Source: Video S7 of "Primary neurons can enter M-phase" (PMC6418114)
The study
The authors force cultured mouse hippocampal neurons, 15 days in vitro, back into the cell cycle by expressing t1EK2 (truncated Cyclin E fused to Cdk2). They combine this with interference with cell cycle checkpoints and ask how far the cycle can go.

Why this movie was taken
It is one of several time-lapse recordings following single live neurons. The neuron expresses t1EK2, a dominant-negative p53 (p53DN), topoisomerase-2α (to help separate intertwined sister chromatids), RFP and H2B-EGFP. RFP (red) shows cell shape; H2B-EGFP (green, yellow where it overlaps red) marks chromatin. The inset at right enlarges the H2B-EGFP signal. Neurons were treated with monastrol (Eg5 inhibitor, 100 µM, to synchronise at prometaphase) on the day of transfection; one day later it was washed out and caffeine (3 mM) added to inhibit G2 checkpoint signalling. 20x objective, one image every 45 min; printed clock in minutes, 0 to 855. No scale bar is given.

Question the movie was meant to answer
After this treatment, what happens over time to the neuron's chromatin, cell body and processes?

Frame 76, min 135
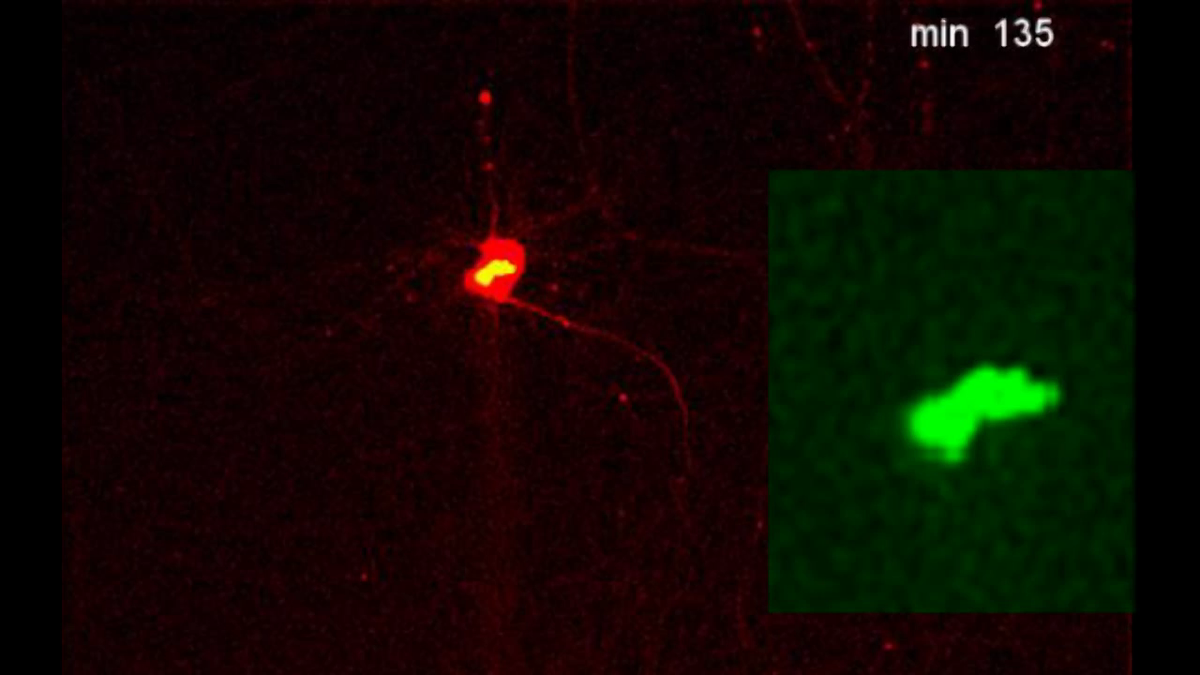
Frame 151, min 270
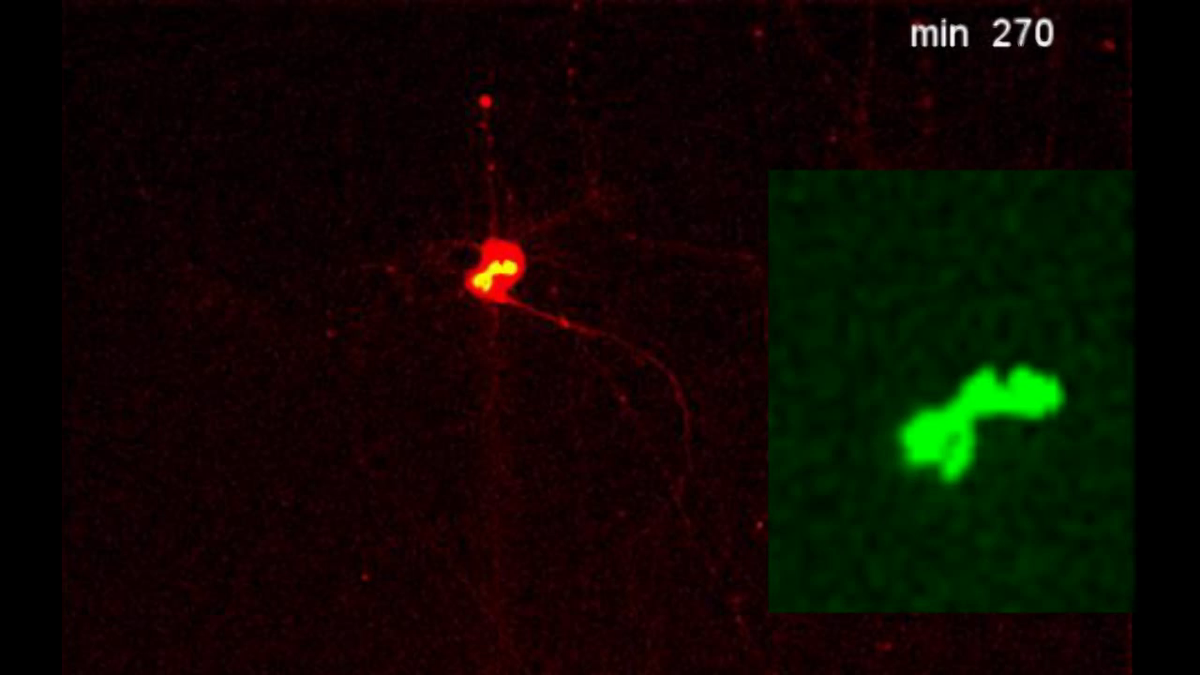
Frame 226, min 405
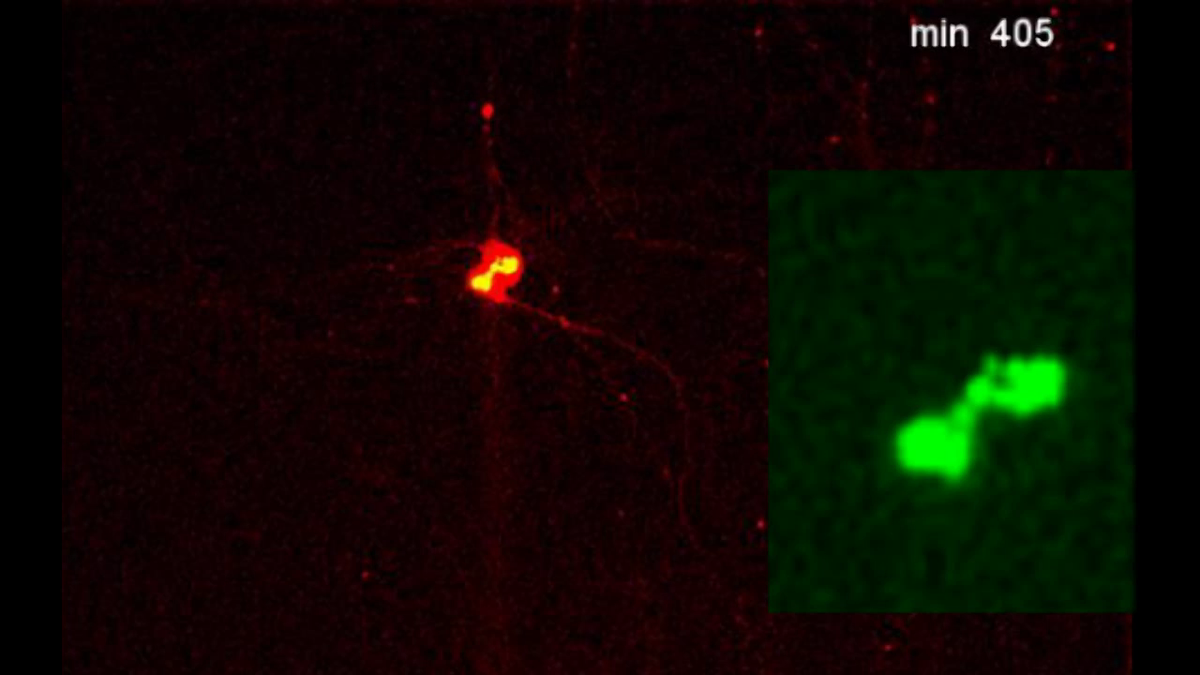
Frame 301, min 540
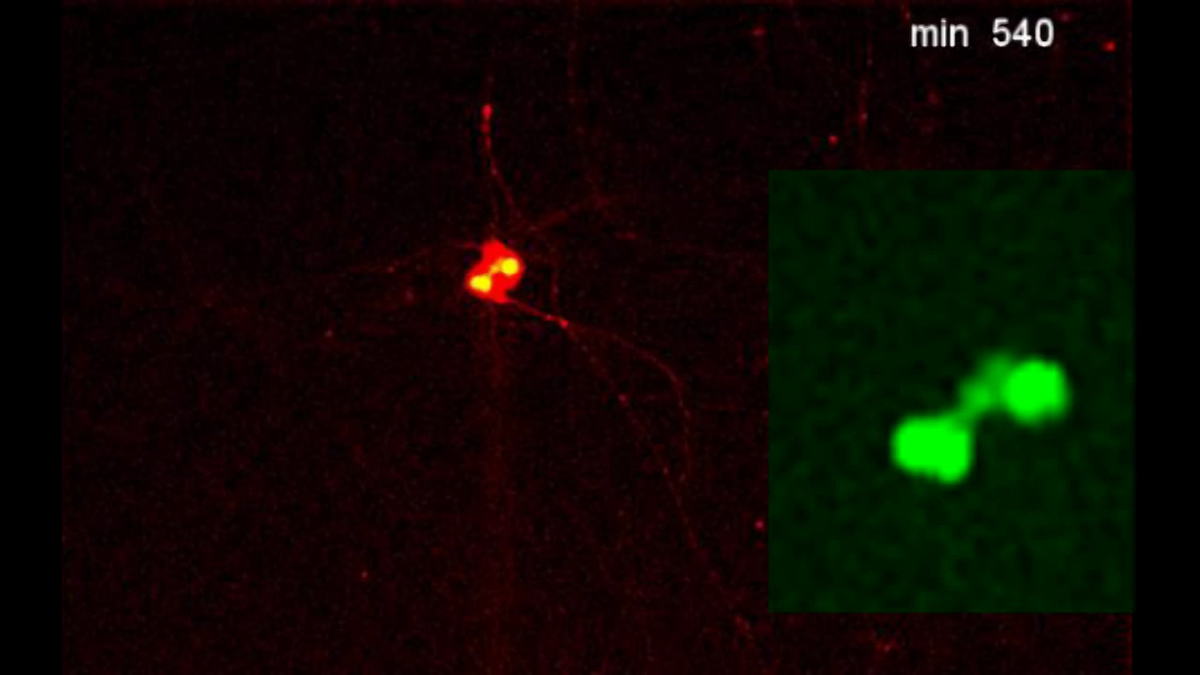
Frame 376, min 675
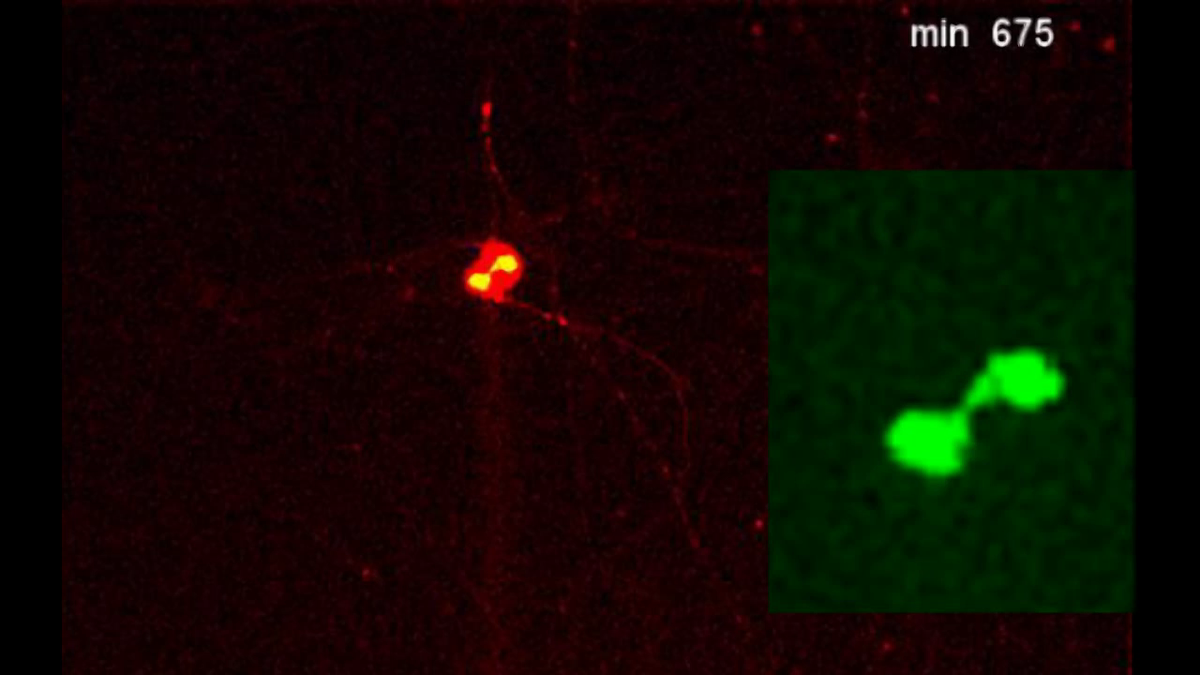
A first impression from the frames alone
Chromosomes part over hours with no visible mitotic exit: possibly cohesion fatigue in an arrested mitosis, not anaphase. Frames: the condensed mass lengthens by min 135 and becomes a bridged pair by min 405. It ends at min 855 as two bodies that never swell, in a soma with no furrow. Established: normal anaphase parts sisters within minutes, and the Cdk1 fall that permits it is followed by furrowing and chromatin decondensation. In cells held long in metaphase, spindle pulling can slowly and asynchronously prise sisters apart without separase (cohesion fatigue). Inference: slow, uneven, tethered separation with persistent compaction and no furrow fits this at least as well as a slow anaphase, and would change the meaning of 'anaphase with binucleation'. Unequal sorting of unseparated chromosomes into two groups also fits. Saturated H2B signal could hide decondensation.

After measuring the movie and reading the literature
Neuron's chromosomes part over hours, staying compact
In one neuron forced to divide, the condensed chromosomes slowly drew out into two similar clumps over about nine hours and stayed small, and the cell body showed no sign of pinching, so the movie alone cannot say whether this was a slow true separation or a stalled division.

The tests that would settle the mechanism (cyclin B1 or separase reporter, lamin, centromere counts) cannot be run on this movie. Everything below concerns one neuron.

It starts already condensed. Its chromatin then draws out: the distance between the two halves grows from 49 to 100 inset pixels by min 540 and stops, while the neck thins from 60 pixels to nothing by min 765. Defocus at min 45-90 inflates one step, but the trend continues through sharp frames. The halves are nearly equal in area, so 'uneven' is not supported. The soma outline becomes more convex, not waisted.

'Never swell' needs narrowing. From min 405 to 855 the outline area is flat (x0.94), yet the brightest cores grow 18%, with a peak of 29%. H2B is saturated, so area is an imperfect guide. In S8 the same approach sees the larger daughter nucleus about double, but its smaller, reportedly pyknotic daughter does not. The paper's multinucleated neurons have round, open nuclei 6 and 9 h after release, though with different drugs. The S7 masses did not visibly reach that state.

The slowness is not general: 0 of 4 other relevant movies repeat it. S9 forms two masses and a furrow within one 30-minute interval; S8 takes about 45 minutes. S6 and S5 follow other abnormal routes.

Was it cohesion fatigue? Published cases show chromosomes leaving a plate and scattering while cells stay in mitosis for hours. Here a tethered dumbbell gives two similar bodies, closer to a hindered, bridged anaphase; bridges are shown in other neurons of the paper. But 20x imaging resolves neither plate nor sisters. Residual Cdk1 activity impairs spindle elongation and delays exit elsewhere and would fit both features; that is inference. Sorting of unseparated chromosomes after monastrol washout, and slow death, also remain. Against complete arrest, lobes smooth from min 540, cores grow slightly, and one process brightens after about min 450, though noisily.

The paper already calls S7 'anaphase with binucleation' and cites it for anaphase/cytokinesis failure. In the passages read it neither times the event nor shows that these two masses became nuclei. That caution about one movie is what is left. Fly neurons are known to become binucleate after mitosis without cytokinesis.

The observation stands with the narrowing above; its cause cannot be told. Hindered separation with delayed exit is about 45% likely, sorting without separation 22%, cohesion fatigue 17%.

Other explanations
1. Unseparated or damaged chromosomes sorted or relaxed into two groups, e.g. spindle recovery after monastrol washout (about 22%). FOR: movie starts already condensed; long tether; no exit; putative aberrant mitotic figures in Fig. 4h, i. AGAINST: near-equal areas, weakly.
2. Cohesion fatigue in a checkpoint-arrested metaphase (about 17%). FOR: slow, hours-long, no clear exit; scattered cells can stay mitotic 8-25 h. AGAINST: published cases show some chromosomes leaving a plate and scattering; here no plate or scatter is resolved at 20x. When scattered cells later form two or three masses, they decondense.
3. Dying cell with compacting chromatin (about 13%). FOR: lobes round up; the S8 daughter that stayed small is the one reported pyknotic; S5 ends as static globules. AGAINST: total chromatin area rises about 30% from min 0 to 855; soma and processes persist.
4. Focus, saturation or display artefact (about 3%). Blur affects min 45-90, the display changes at 765; separation spans sharp frames between.

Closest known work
Nearest: PMC6418114 (source; opened): this same cell, called anaphase with binucleation. Left as new: its slow time course and the lack of nucleus-like swelling, in 1 neuron.
PMC3149067 (opened): prolonged metaphase in HeLa/RPE1 gives uncoordinated cohesion loss, scattering and long mitosis. Differs: scatter, not a bridged equal pair; single chromatids proven.
PMC3492190 (opened): APC/C inhibition in HeLa gives cohesion fatigue, gradual movement to poles, arrest, death. Differs likewise.
PMC6706241 (opened): undegraded B-type cyclin impairs spindle elongation and delays exit. Same: slow separation with compact chromatin. Differs: fly S2 and human cells, reporters.
PMC3510051 (opened): fly R8 neurons re-enter mitosis and become binucleate without cytokinesis. Same: neuron, no cytokinesis. Differs: largely fixed tissue, interphase nuclei re-form.
PMC8264763 and PMC7098889 seen in search only.

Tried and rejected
H2B brightness as decondensation test: about 40% saturated. Soma waist as furrow: notches sit at process bases and solidity rises. Process brightness as proof of exit: noisy, falls after the display change; an earlier neurite script gave no output. 'Never swell' as an absolute: narrowed, because bright cores grow 18-29%. S8 as a clean control: only 1 of 2 daughters swells. Micrometre speeds: no scale bar. Literature searches for cyclin E-Cdk2 delaying exit or slow anaphase in mammalian neurons found no matching case.

